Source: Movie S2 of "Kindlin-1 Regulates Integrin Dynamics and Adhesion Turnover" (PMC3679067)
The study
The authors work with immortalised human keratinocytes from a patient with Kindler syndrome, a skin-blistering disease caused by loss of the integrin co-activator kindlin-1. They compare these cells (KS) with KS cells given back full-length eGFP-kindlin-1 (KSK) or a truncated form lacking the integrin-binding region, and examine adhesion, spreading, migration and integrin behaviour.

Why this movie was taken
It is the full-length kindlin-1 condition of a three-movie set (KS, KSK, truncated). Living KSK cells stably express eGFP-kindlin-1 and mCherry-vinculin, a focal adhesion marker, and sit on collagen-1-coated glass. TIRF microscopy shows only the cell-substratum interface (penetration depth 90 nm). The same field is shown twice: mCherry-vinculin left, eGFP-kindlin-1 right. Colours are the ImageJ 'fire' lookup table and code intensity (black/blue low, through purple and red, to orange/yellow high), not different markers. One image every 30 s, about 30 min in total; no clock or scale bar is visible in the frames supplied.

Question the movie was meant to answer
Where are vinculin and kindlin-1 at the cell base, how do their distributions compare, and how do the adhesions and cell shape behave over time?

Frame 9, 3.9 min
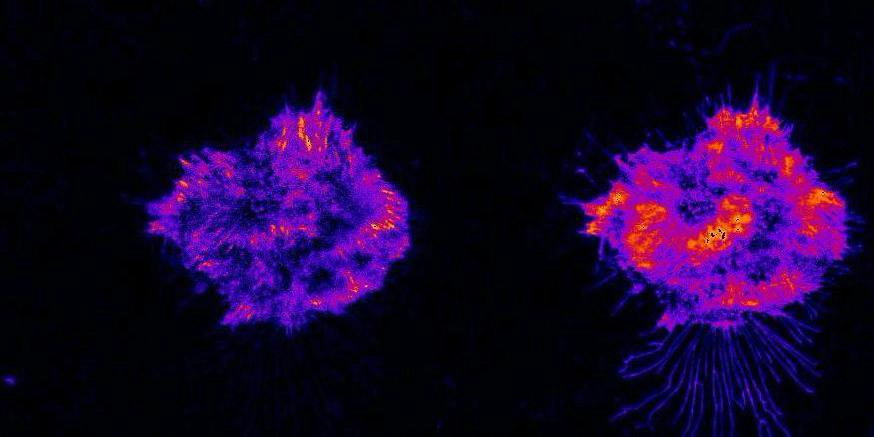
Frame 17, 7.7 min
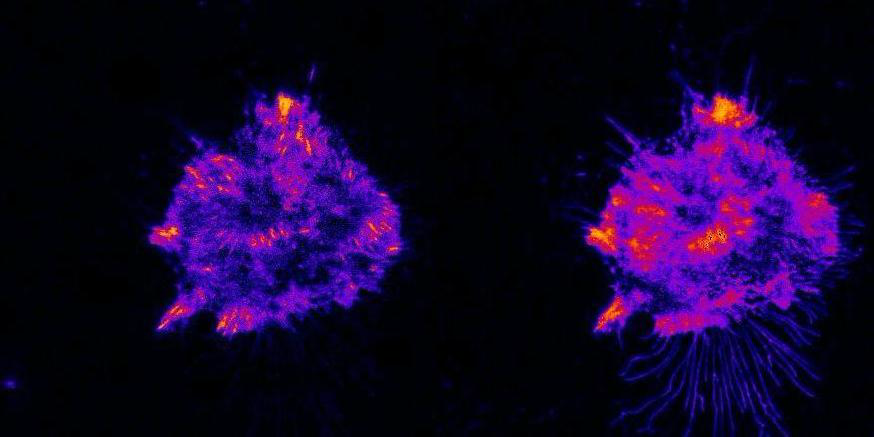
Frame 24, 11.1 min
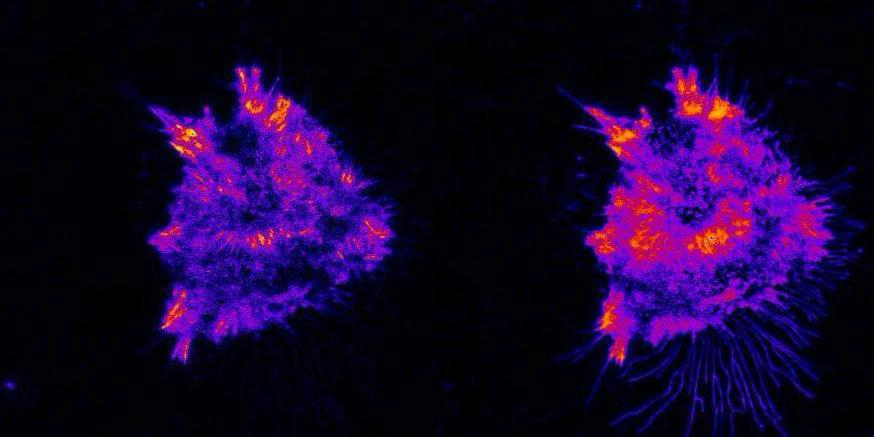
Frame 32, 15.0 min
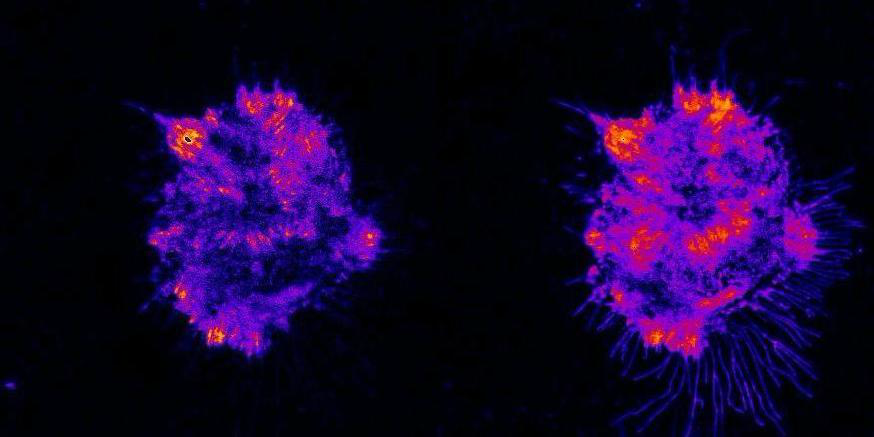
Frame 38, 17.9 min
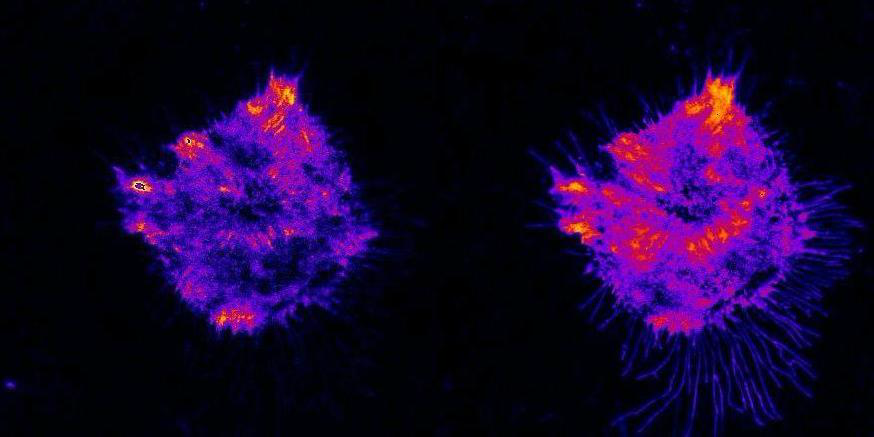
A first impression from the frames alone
The central vinculin row is a long-lived, substrate-fixed line, and rear withdrawal stops at it. Seen: a row of short streaks lying side by side is clear by about 3.4 min and stays at nearly the same place on the glass to 30 min, while peripheral anchors come and go within minutes. When the side facing the fibres collapses (about 24-26 min), the margin withdraws to just outside this row, becomes smooth and largely stays there, and vinculin in the row strengthens in the last frame. Inference: the row may be an internal mechanical boundary, an adhesion line bearing arc or perinuclear actin tension that sets where the rear stops. That would make adhesions under the body, not only peripheral ones, determine shape. The notes report the row's persistence but do not link it to where the rear edge stops. The stop could be coincidence because the movie ends soon after.

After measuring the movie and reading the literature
Rear of one skin cell halts near old adhesions
In one filmed skin cell, a row of adhesions under the cell body stayed fixed to the glass, and when the rear collapsed once, part of it came to rest about 2 micrometres outside that row; whether the row caused the halt was not shown, and the tests that could be run do not single it out.

This rests on one collapse in one cell. The tests that would show cause (row ablation, force, actin and nuclear markers, longer films) cannot be run, and the substitutes came out neutral or against.

What is seen. Short vinculin streaks lie side by side beneath the cell body and, after the first few minutes, move only as the debris does, by stage drift. Slip against the glass is about 0.2 µm or less, and parts of the row last the whole film. Some streaks precede the reader's frame 8. Peripheral anchors are mostly shorter-lived, but some last 15-27 min.

Between about frames 46 and 57 the rear collapses, sweeping from right to bottom. At 50-70 degrees the margin moves in by about 5 µm at about 1 µm/min, then nearly stops, 2.4 ± 1.2 µm outside the row on average over 20-100 degrees. At 95-100 degrees it has not come near the row. Vinculin rises clearly only in the right half; the left half regains an earlier level.

What counts against a barrier. Rear speed is no lower where vinculin or kindlin lies just inside the margin than in angle-shifted controls. The resting outline does not follow the row. Distance from the old edge predicts which rear survives as well as kindlin does, and better than vinculin. Pauses occur all round the cell. At 60-70 degrees the rear earlier rested for 12-14 min just outside another fixed line; that line then vanished and the rear passed. The halt at the row is watched for only 2.5-8 min.

What counts for an attachment effect. Of 12 halts after fast retreat, 9 had more vinculin inside than in the strip lost, and the 3 without it later gave way; but these are patches of one cell and most occur late.

I favour ordinary stepwise peeling to a better-attached zone, at 45%, with coincidence, or a limit set by the cell body, at 30%. Attachment, tension and mechanism are inferred.

The KS and del581 films, one cell each, show no comparable row and cannot test a halt.

The paper boxes this row in Fig. 5B and states that the adhesions are stable, but does not link it to the rear edge. That long-lived rear adhesions hold the tail is established, and lifetimes near an hour are ordinary. What is left is a weak lead: an internal row as a possible fallback anchor.

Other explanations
1. The row is an internal mechanical boundary that sets the rear (first reader). About 15%. For: timing, proximity, the rise in the right half. Against: no speed-adhesion relation, stops about 2.4 µm short, does not copy the row's shape, not reached at 95-100 degrees, and an earlier fixed line was overrun.

2. Coincidence: contraction ran its course, or the nucleus or thick cell body limits the rear, and the film ends 2.5-8 min later. About 30%. For: edge distance predicts as well as adhesion; pauses are common all round; speed test neutral. Against: late stillness is concentrated on the 20-100 degree sector. No nuclear marker.

3. Reverse causation: the collapsed rear now pulls on the row and strengthens it. About 5% as the sole account; compatible with 1 and the leading explanation. Untested.

4. Artefact (drift, focus, threshold). About 5%. Drift was measured and removed; the halt is seen at two thresholds and in both channels. But eGFP steps up about 30% at frames 50-53 without a rise in the fibres, so closer contact with the glass may contribute.

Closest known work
Nearest: PMC7463699 (opened). Its introduction says peripheral stress fibres end in stable, long-lived adhesions at the cell rear that stabilise the tail, and that destabilising rear adhesions is a prerequisite for retraction. Same principle; differs in being fibroblasts, with adhesions at the rear rather than a row already under the body. What is left as new is only a correlation in one cell.

PMC3679067 (source, opened): same cell; reports stable adhesions and boxes this row, without linking it to the rear edge.

PMC6639384 (opened): mean focal adhesion lifetime 55 min and dynamics that depend on location. It makes a 30 min row unremarkable; no rear-stop claim.

PMC3086868 (opened): in keratocytes, adhesion and contraction together set edge expansion and retraction; no discrete row.

PMC10881163 (abstract only): stable trailing edge of keratinocytes and Cdc42. PMC7877910 (abstract only): cortical stress fibres assemble preferentially under the nucleus; a possible partner for the row, untested.

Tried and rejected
Per-column and radial masks with a strong opening: thin bridges break and the margin jumps by 50 px between frames; replaced by the outermost threshold crossing of angle-averaged radial profiles. The edge-distance and AUC test in a check used such masks and is only indicative. Luminance inversion of the colour table: not monotonic; nearest-colour inversion with median filtering was used, so intensities are relative. Tight box on the small bright spot as drift marker: unstable, wide box stable. Top kindlin debris lost track late. Lagged correlation of vinculin texture gave 0.52 (this film) and 0.51 (KS) at 20 frames, so it does not support greater stability here. First run of the halt test failed on a filter option and was repeated.

